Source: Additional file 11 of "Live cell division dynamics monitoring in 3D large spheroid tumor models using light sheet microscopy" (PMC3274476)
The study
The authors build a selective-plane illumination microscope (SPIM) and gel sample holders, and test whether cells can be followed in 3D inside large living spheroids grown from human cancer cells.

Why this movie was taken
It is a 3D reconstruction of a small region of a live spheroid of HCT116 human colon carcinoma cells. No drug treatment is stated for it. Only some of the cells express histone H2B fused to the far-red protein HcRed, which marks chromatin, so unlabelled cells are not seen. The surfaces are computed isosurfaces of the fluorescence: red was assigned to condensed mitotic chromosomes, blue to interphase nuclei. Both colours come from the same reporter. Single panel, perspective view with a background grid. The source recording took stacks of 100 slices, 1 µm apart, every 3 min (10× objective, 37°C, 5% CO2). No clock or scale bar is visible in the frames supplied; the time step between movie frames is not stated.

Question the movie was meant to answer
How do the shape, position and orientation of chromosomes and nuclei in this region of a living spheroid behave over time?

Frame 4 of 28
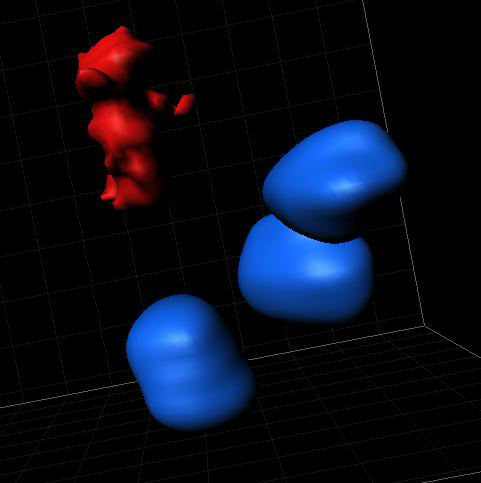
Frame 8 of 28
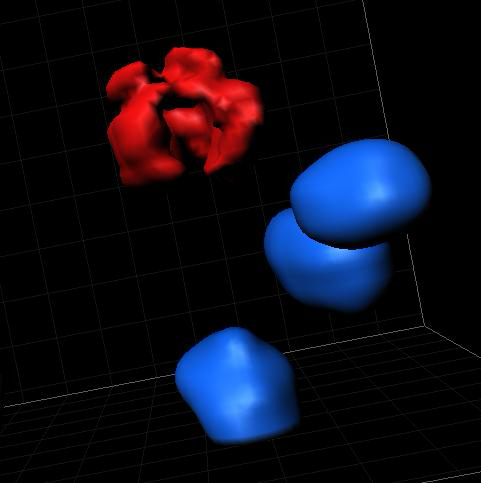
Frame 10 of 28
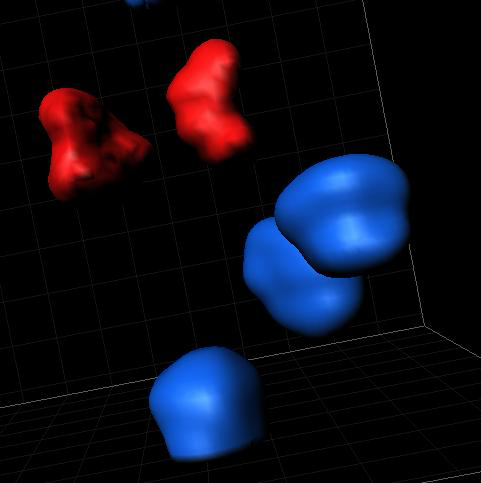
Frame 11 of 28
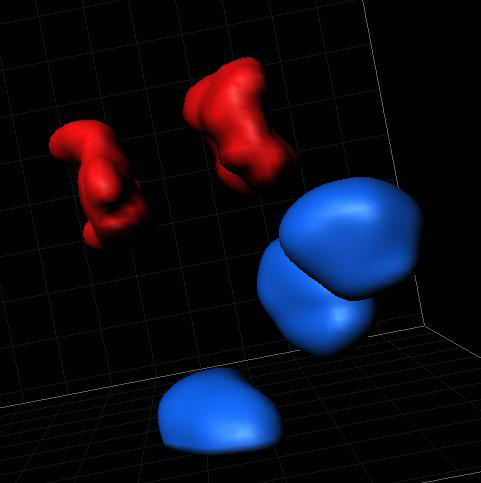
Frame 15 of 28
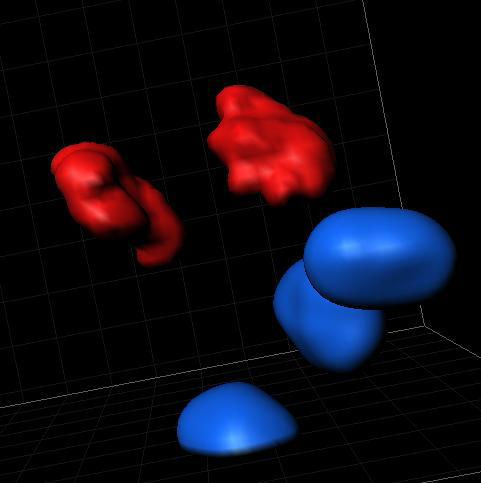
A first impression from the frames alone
Chromatin off the plate may be the same material that later lags and looks detached. The notes treat these pieces separately, but they form a possible chain. Frames: small pieces or a loose lobe lie off the column, toward the paired nuclei, in frames 3-6. One piece sits inside the opening ring in frame 8. The far set trails a projection toward its sister in frames 9-10, and carries a strand that looks detached at its lower end in frames 13-14. Established: chromosomes that align late or carry merotelic attachments (one kinetochore pulled from both poles) can lag in anaphase and sometimes form micronuclei or misshapen nuclei. Inference: one or a few late chromosomes may have been segregated with a delay and joined the far daughter at its edge. Identity cannot be followed across frames, and a thresholded surface breaks up thin arms.

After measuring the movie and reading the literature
Loose chromosome pieces: linked journey not supported
In one dividing tumour-spheroid cell, scraps that look detached from the chromosomes appear joined to the main mass in the raw projection and are gone as a separate stub before the chromosomes part, so one late chromosome making the whole journey is not supported, although depth was not tested.

Could scraps beside the metaphase plate, a projection in anaphase and a detached-looking strand afterwards be one late chromosome? This rests on one cell and one anaphase. Three deciding tests could not be run: following voxels in the raw stack, a kinetochore label, and a second untreated anaphase (0 found in 4 other movies).

The rendered shapes are there. Islands sit beside the plate in frames 3-6, an inner piece lies in the frame 8 ring, the far set reaches toward its sister at frame 9, and a lower piece separates at frames 13-14. No frames repeat.

Additional file 9 shows the same cell as a greyscale projection. Flipped left to right it matches in 16 of 16 frames compared, at three minutes per frame. There the frame 4 islands are a stub joined to the plate, with a shallow neck in two rows. The flank shortens from 8-9 px in frames 3-4 to 5 px at frame 7, with no separate stub. At frame 8 the halves are joined by signal of at least 127. In 2 of 2 frames the late strand is joined above background, and it is continuous at frame 15. The first reader's refuting conditions are met in projection; depth remains untested.

Some results go against a pure rendering account. At frame 9 the far set has a real shoulder (115-130 against 70-90), fading by frame 10, though a dim neighbour overlaps. The surface still shows a bump at frame 7. My three thresholds on the greyscale frames did not reproduce the frame 13-14 split, so threshold breakup is an inference, backed by surfaces in the paclitaxel movie: extra pieces in 21 of 34 frames, some perhaps real, and one cell nearly lost for a single frame.

The authors plotted frames 1, 6, 8, 9 and 16 in Fig 3C, and arrowed frame 9 as sister chromatid disjunction. They do not discuss lag or link the pieces. The nearest paper I opened, PMC6359495, already shows with tracking that late-aligning chromosomes lag more often, in this cell line. Brief anaphase lag (PMC8629432) and lag in spheroids (PMC5438690) are also known. Nothing new is shown here.

Verdict: ordinary division with a breaking surface, about 65%; a brief lag at frame 9 alone, about 20%; neighbour capture, about 10%; the full chain, about 5%.

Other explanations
1) One late chromosome through the whole chain, about 5%. For: the order in time fits; late-aligning HCT116 chromosomes tend to lag (PMC6359495). Against: no separate object at frame 7 in S9; early pieces face the near daughter while the frame 9 projection belongs to the far one (possible for sister chromatids, but no evidence of identity); 3 min sampling.
2) A brief lagging chromatid at frame 9 only, unlinked to frames 3-6, about 20%. For: shoulder 115-130 and a nearly bridging surface. Against: mostly absorbed by frame 10; an ordinary long arm looks the same without a kinetochore marker.
3) A dim neighbouring nucleus caught by the surface, about 10% as main cause. For: a dim body (about 70-85) lies between the sets in S9 frames 9-12. Against for frames 3-6: the dim body there is on the opposite flank.
4) Repeated frames: excluded, 27 of 27 adjacent pairs differ (mean 6.3-15.8 levels).

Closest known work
Nearest: PMC6359495 (opened): late-aligning chromosomes in HCT116 and HeLa cells lag more often; supported by photoactivated tracking and counts in culture. Left as new here: nothing shown; only an unreplicated suggestion in a spheroid.
PMC8629432 (opened): kinetochore tracking; 18% of control cells have at least one briefly lagging kinetochore, mostly corrected. Position within the plate did not differ for laggards.
PMC5438690 (opened): mitosis in spheroids; alignment appeared correct, lagging chromosomes often seen in anaphase. No chain from off-plate chromatin.
PMC10035514 (opened): misaligned and lagging chromosomes in breast tumours and organoids, as separate error classes.
PMC9066052 (search opening only): misaligned chromosomes outside the spindle zone raise missegregation.

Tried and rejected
Dim neighbour as source of frame 3-6 pieces: opposite flank. First frame 8 bottleneck (18) used a neighbouring nucleus as second peak; rerun with correct peaks gave 127. Unequal daughters: equal at frames 9-10, then varying in opposite directions at frames 11-12, so not used either way. Splitting the far set by three thresholds: no piece of at least 8 px in frames 12-16; this does not reproduce the surface gap. Second arrowed cell as replicate: no clear anaphase. S10 as an independent view: runs one frame early, depth not matched, so timing only. S13 extra pieces as pure artefact: cannot be separated from real unaligned chromosomes; only the frame 26 dropout is clearly rendering.

